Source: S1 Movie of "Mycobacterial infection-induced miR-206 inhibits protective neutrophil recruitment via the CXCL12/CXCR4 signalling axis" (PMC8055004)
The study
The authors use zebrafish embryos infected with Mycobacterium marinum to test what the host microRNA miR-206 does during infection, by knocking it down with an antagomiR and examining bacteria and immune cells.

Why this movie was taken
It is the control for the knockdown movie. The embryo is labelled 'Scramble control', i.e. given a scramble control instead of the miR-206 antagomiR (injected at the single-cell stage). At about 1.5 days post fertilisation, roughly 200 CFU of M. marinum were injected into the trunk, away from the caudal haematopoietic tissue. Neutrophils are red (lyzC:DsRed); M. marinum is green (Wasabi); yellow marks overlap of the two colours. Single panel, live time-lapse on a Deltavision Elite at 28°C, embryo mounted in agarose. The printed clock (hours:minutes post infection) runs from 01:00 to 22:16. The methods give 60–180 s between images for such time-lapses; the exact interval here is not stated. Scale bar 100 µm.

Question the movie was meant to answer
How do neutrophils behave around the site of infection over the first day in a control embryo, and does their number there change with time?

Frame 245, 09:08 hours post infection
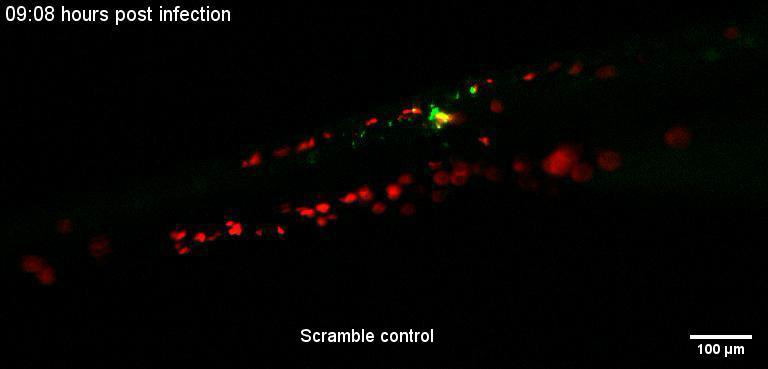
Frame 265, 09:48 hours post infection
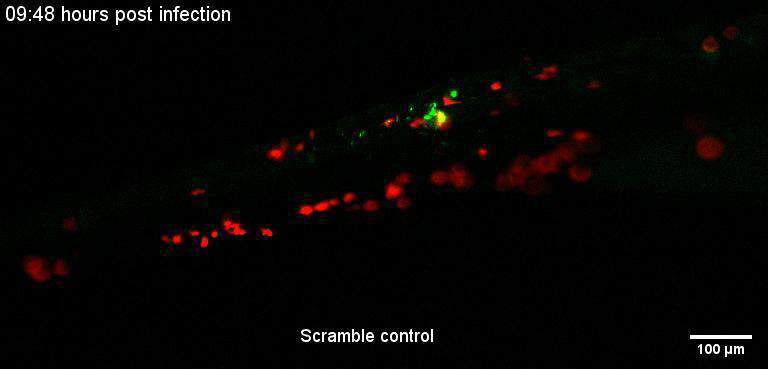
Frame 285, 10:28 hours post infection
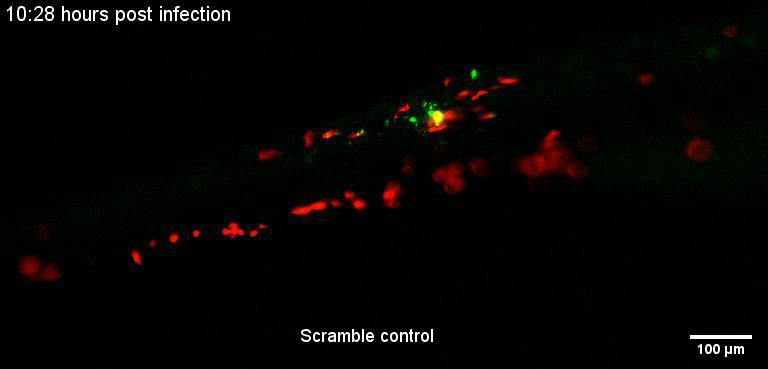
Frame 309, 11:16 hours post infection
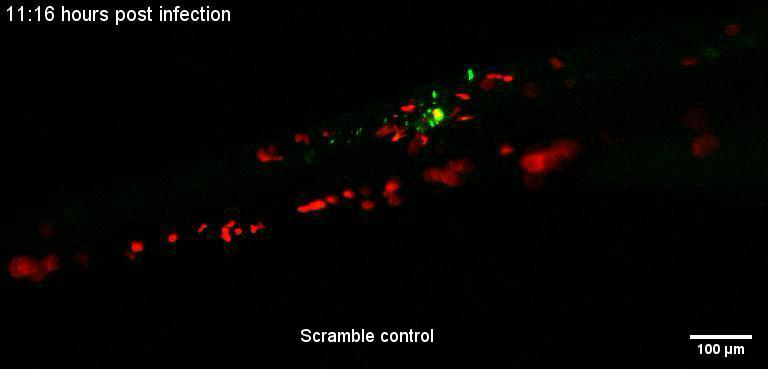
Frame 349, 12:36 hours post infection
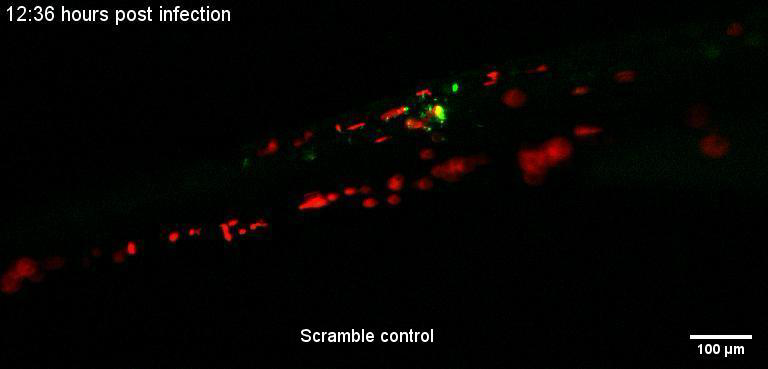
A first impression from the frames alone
A neutrophil crosses rapidly from the infection back to the ventral band. Seen: a sharp, compact neutrophil at the deposit's ventral edge at 11:16 reaches the band by 11:28, about 75 µm at roughly 6 µm/min. Known: reverse migration is described at zebrafish wounds. Inference: neutrophils may leave a mycobacterial focus alive and re-enter the haematopoietic niche while bacteria persist, so local number would depend on exit as well as recruitment. Sampling is sparse enough that an identity swap is possible.

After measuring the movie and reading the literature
One neutrophil leaves infection, nears the ventral band
In one control zebrafish embryo, one white blood cell crawled from beside the bacterial deposit down to the row of neutrophils below in about 12 minutes and then vanished from view without visibly joining the row, while other cells in the same gap went up, went down or turned back, so this looks like ordinary two-way traffic.

What cannot be shown comes first. The film has no depth, no vessel marker and no label for cells that touched bacteria, so engagement with bacteria, niche re-entry and any Cxcr4 mechanism are untested. The one check of entry that could be run went against it: after the moving cell vanishes at frame 319, the neighbouring band cluster does not visibly gain a cell through 337, and its fluorescence shows no step.

The movement itself is there, for one cell in one embryo. A compact, in-focus neutrophil starts just below the deposit in frame 309 and is lower in each kept frame to the level of the ventral band in 315: about 73 um in 12 min, about 6 um/min. A dim neutrophil parked in the gap crosses its path, and distance alone cannot rule out a swap. Brightness can, mostly: the dim cell carries 9-10 thousand units before and 8.4-9.1 thousand after settling, the moving cell 13-14 thousand, and their overlap is near the sum. The dim cell does not fully recover its earlier brightness and its sharpness later overlaps the other's, so I leave about 8% for a swap and put one continuous cell at about 85%.

The gap carries traffic both ways. Of seven paths measured by hand, two ascend, one approaches from the right, two turn back to the band and two descend, this cell and a slow, dim, less certain one. A single-setting automatic linker gave two up, two down (one unchecked), three turning back from the band and one from the deposit, and missed some paths seen by eye. This cell has the highest mean speed of the seven, but others take steps as long. A patrolling cell that never touched bacteria remains a serious alternative. The knockdown movie has no usable band; the wound movie was viewed only as stills.

The paper already measures departure: control neutrophils stay roughly 1.3 h on average (Fig 3D), and the authors attribute numbers to recruitment and retention. Figures 4, 5 and 6 plot levels and colocalisation, not destinations. Repeated travel between wound and vasculature is described in zebrafish (PMC3401556). What remains new is one unlabelled example near M. marinum. Photoconverting cells in contact with bacteria would decide it.

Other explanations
(1) Identity swap with the dim parked neutrophil at 309-313: allowed by distance, opposed by flux and peak; about 8%. (2) A patrolling cell that came up from the band without touching bacteria and went back: 2 hand-measured and 3 automatic tracks turn back from the band, so this is a common behaviour here, and the claimed cell's origin before 307 is lost in a crowded margin; about 40%, compatible with a real track. (3) It passes above or below the band, leaves focus or enters a vessel: favoured by its thinning at 317, disappearance at 319 and no cell gained by the cluster; about 50%, compatible with a real track; no depth or vessel marker. (4) Dying cell or passive drift: steady directed steps while the deposit stays put argue against it; under 5%, although the disappearance at 319 means death at that moment is not excluded.

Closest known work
Nearest opened: PMC3401556 (passages; review): in zebrafish wounds neutrophils mobilised from the CHT often migrate between the wound and the vasculature several times before departing, by tissue or vessel. Same back-and-forth; differs in wounds and photoconverted cells. What is left as new: one unlabelled example beside M. marinum. PMC8055004 (source, passages): residence time at M. marinum foci, destination not reported. PMC6684839 (passages): photoconverted neutrophils leave a tail wound, faster with AMD3100. PMC9686117 (passages): review, including return to bone marrow after sterile liver injury in mice. PMC7289964 (passages; review): no matching M. marinum neutrophil return found. PMC2693671 (passages): Leptospira-infected phagocytes near haematopoietic tissue; different route. Abstract only: PMC4479041 (mouse neutrophils leave microbe-bearing skin for lymph nodes, CXCR4-dependent), PMC3413999 (drift-diffusion of neutrophils leaving zebrafish wounds).

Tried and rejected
Came out against re-entry: no gained cell in the left cluster at 319-337 and no step in its fluorescence, which fluctuates by as much as one cell and is weak evidence. A streak reappears beside the cluster at 339 and merges at 341-343, 44 min or more later, identity unknown. Identity swap: disfavoured by flux and peak, though distance is ambiguous and the dim cell's sharpness ratio overlaps later. 'Rapid' as exceptional: weakened, not disproved, since this cell is the fastest mean of 7 but its steps lie within those of others. Clock jumps or identical kept frames: none found in those checked; alternate frames were unavailable. S2 kymograph shows mostly stationary objects and no usable band. Hand paths were chosen by eye; the automatic linker was run once with one setting, missed hand-seen paths (467-475, 137-159) and is not a full census.

